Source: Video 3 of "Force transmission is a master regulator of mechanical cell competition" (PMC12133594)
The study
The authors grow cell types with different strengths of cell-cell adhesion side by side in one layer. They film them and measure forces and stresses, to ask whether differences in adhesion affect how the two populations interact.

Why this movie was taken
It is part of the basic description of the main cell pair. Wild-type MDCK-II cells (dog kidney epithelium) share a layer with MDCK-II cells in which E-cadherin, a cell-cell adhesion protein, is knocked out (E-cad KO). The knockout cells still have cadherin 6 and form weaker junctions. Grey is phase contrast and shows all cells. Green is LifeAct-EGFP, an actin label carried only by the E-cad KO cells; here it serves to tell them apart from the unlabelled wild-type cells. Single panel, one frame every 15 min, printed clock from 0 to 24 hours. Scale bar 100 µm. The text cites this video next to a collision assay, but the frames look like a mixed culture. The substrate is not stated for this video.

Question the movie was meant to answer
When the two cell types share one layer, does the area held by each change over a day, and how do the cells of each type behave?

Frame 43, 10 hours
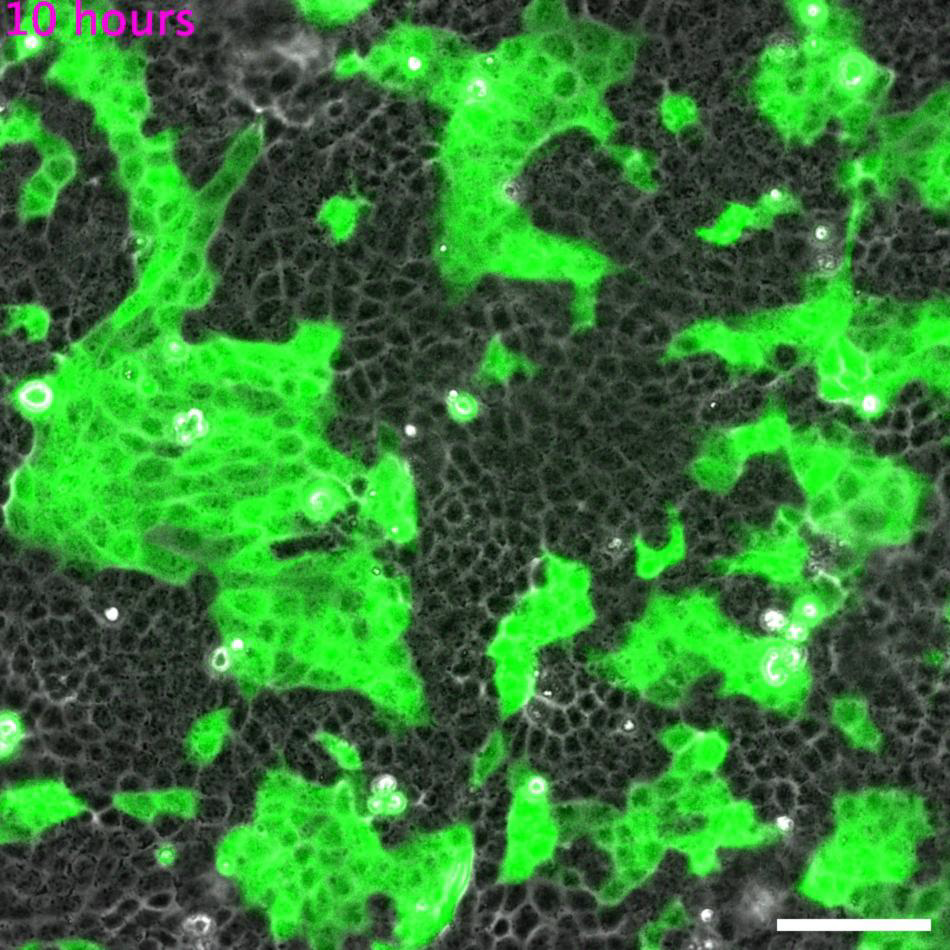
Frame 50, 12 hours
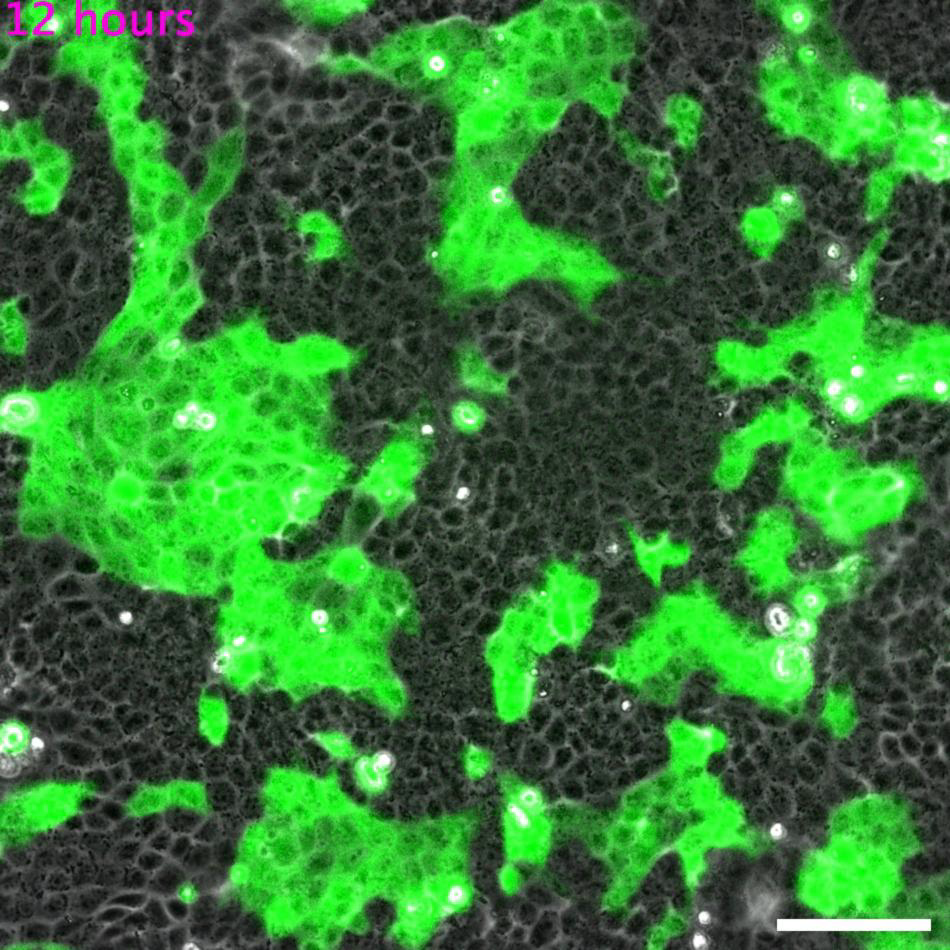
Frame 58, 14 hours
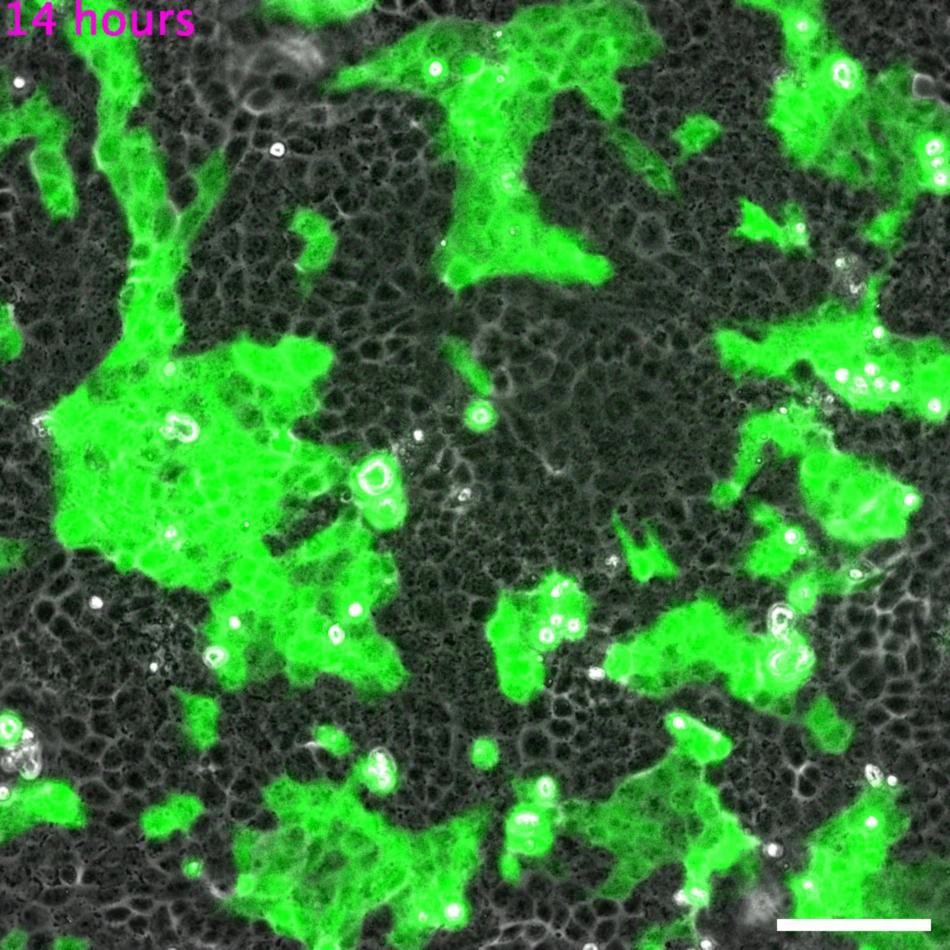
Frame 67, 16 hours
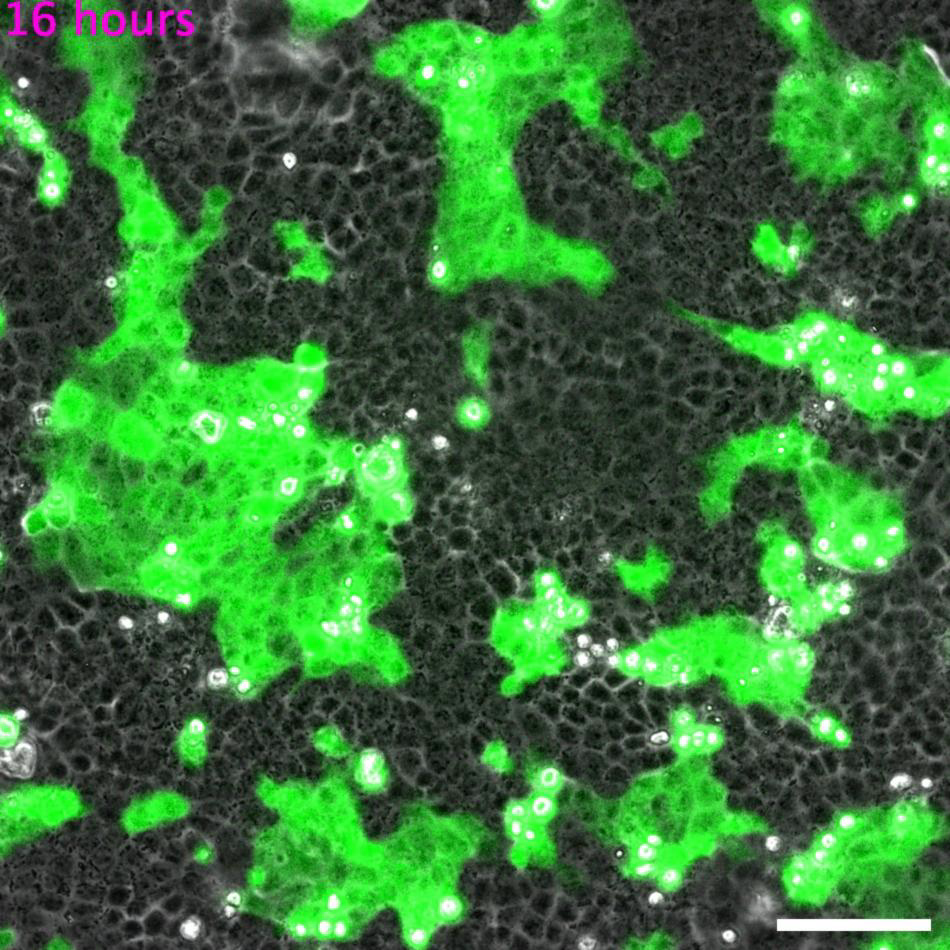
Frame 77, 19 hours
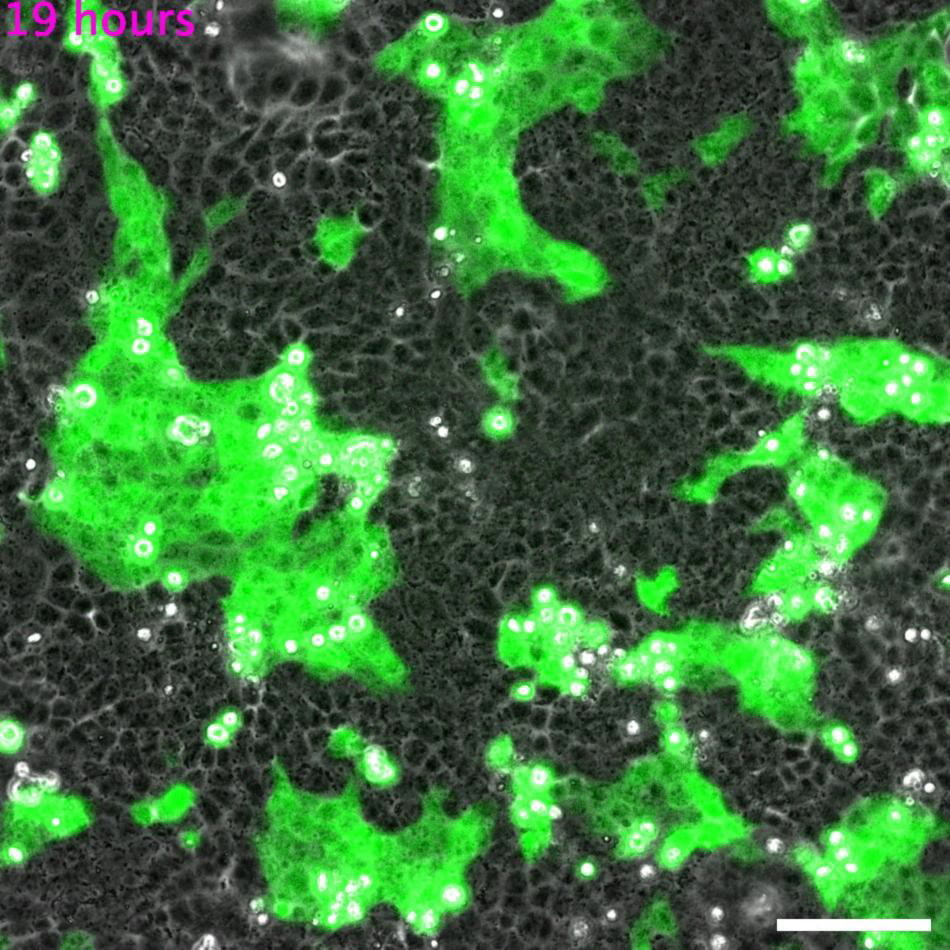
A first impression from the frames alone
A KO fragment rounds up, turns into a group of small bodies, then loses most of its label within about 45 min while the neighbouring mound stays labelled. The frames show one traceable history. The fragment is stretched and nearly isolated around frames 47-50 and carries a large phase-bright ring in frames 53-66. It becomes a lobe studded with many small bodies in frames 69-77. Between frames 77 and 80 much of the labelled lobe is replaced by unlabelled grey bodies. The upper-right arm next to it carries a similar crowd of bodies but stays labelled and mound-like to the end. The notes treated the two lobes as behaving alike. Inference: similar-looking piles may hold cells in different states, intact extruded cells in the arm and fragmenting or lysing cells in the lobe. If the bodies outnumber the few cells the fragment held when isolated, that would favour fragmentation over one body per extruded cell. Rejoining the island complicates this count.

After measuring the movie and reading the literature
Squeezed-out cells lose their label one by one
A detached piece of the losing cell population rounds into two large balls that lose their green label abruptly and 2.5 hours apart, and seven other rounded bodies elsewhere in the movie do the same, as would be expected if squeezed-out cells die and leak, though no dye tested this.

No dye, caspase reporter, nuclear label or z-stack exists for this movie, so membrane rupture and cell number cannot be tested. What follows separates what is seen from what is inferred.

Seen: the knockout fragment is flat until frame 51, retracts at 52 and is two round bodies by 53-54, the upper with a phase ring about 28 by 26 um. The lower body loses its label first, over frames 67-69, which the first reader missed. The ring becomes beaded as the fragment rejoins the island, and loses its label over frames 77-79 while its phase brightness hardly changes. About half of the labelled lobe is lost; a chain of bodies beside it stays bright. Drift and display changes do not explain this.

The contrast with the arm holds only for the arm's centre. A rounded body at its tip loses its label between frames 82 and 83, and a region at its lower edge dims later. The reader's own refutation test is thus partly met.

Across the movie I measured 14 selected candidates in fixed regions. Nine show clear abrupt loss and five are unclear because of movement or gradual change. The nine include the two lobe bodies and the arm tip. No rate can be given, and a large ring elsewhere keeps its label from frame 40 to 64.

Inferred: delayed leakage of detached, dying cells. In four timed cases label loss follows rounding by about 2 to 6 h, within the hours over which the authors see annexin V appear. They state that 70% of knockout cells leave alive and die later. But evidence is mixed: phase brightness falls just before loss in five of nine cases and not in four, and the lower body leaves little behind, so floating off is possible for some. Secondary necrosis of uncleared cells is established elsewhere. What remains new is a visible last step in one movie.

Fragmentation is not established, because counts are unreliable and neighbours enter the lobe. One giant cell leaving as a unit is possible for two cases but untested.

The source figures and supplement I opened, including Supplementary Figs. 2 and 6, show bodies accumulating but do not follow label loss. Knockout cells could not be tested in other movies; in Video 9 one wild-type-labelled ball vanishes, so the event may not be special to knockouts. A practical inference is that bodies that lost their label would look wild-type in late colour-based counts.

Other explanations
(1) Labelled bodies float off and expose unlabelled debris: about 20% overall. For: the lower body leaves little, and phase pattern correlation across frames 77-78 is only 0.34. Against: material stays in the two ring cases.
(2) The fragment breaks into many small bodies: about 25% as a contribution. For: the ring turns beaded at frames 68-71. Against or undecided: the fragment rejoins the island, the chain keeps its label as separate bodies, counts are unreliable.
(3) Lobe and arm in intrinsically different states: about 20%. For: the arm centre stays labelled to frame 97. Against: its tip body and edge lose label.
(4) Drift, focus, display or bleaching: under 3%; single bodies drop beside stable neighbours.
(5) Engulfment by wild-type cells: about 5%; not tested directly, no uptake seen.

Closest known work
Nearest: PMC12133594 (source, opened): same cells; live elimination, then annexin V within hours. Left as new: only the visible last step, abrupt loss of LifeAct from single bodies, in 9 selected events of one movie. PMC8720079 (opened, passages): uncleared apoptotic cells go on to membrane permeabilisation and size-dependent dextran efflux; same general process, but L929 cells with anti-Fas, not extruded epithelium. PMC12571905 (opened, one Methods passage; abstract in search): crowding makes live cells extrude and then die; no label loss in what I read. Abstract or title only: PMC13631255 (secondary necrosis), PMC9257086 (extrusion of infected cells). Searches for giant-cell extrusion in epithelia gave no match; few searches were made.

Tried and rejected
Field-wide detectors mostly caught moving borders, the clock and the scale bar; they give no event rate. The strict version found nothing in Video 4, but that layout cannot show loss; displayed hits of the relaxed version were mainly moving cells, so no negative is claimed. Body counting was rejected as a test of fragmentation. Low-threshold fragment area merged with the island. Wild-type area from phase minima (560 px) was too rough to give a cell number. My first claim that swelling precedes loss rested on one body; measured on nine it holds in five and is no longer used as proof. My first claim of a 4 to 6 h delay left out the arm tip (about 2 h).

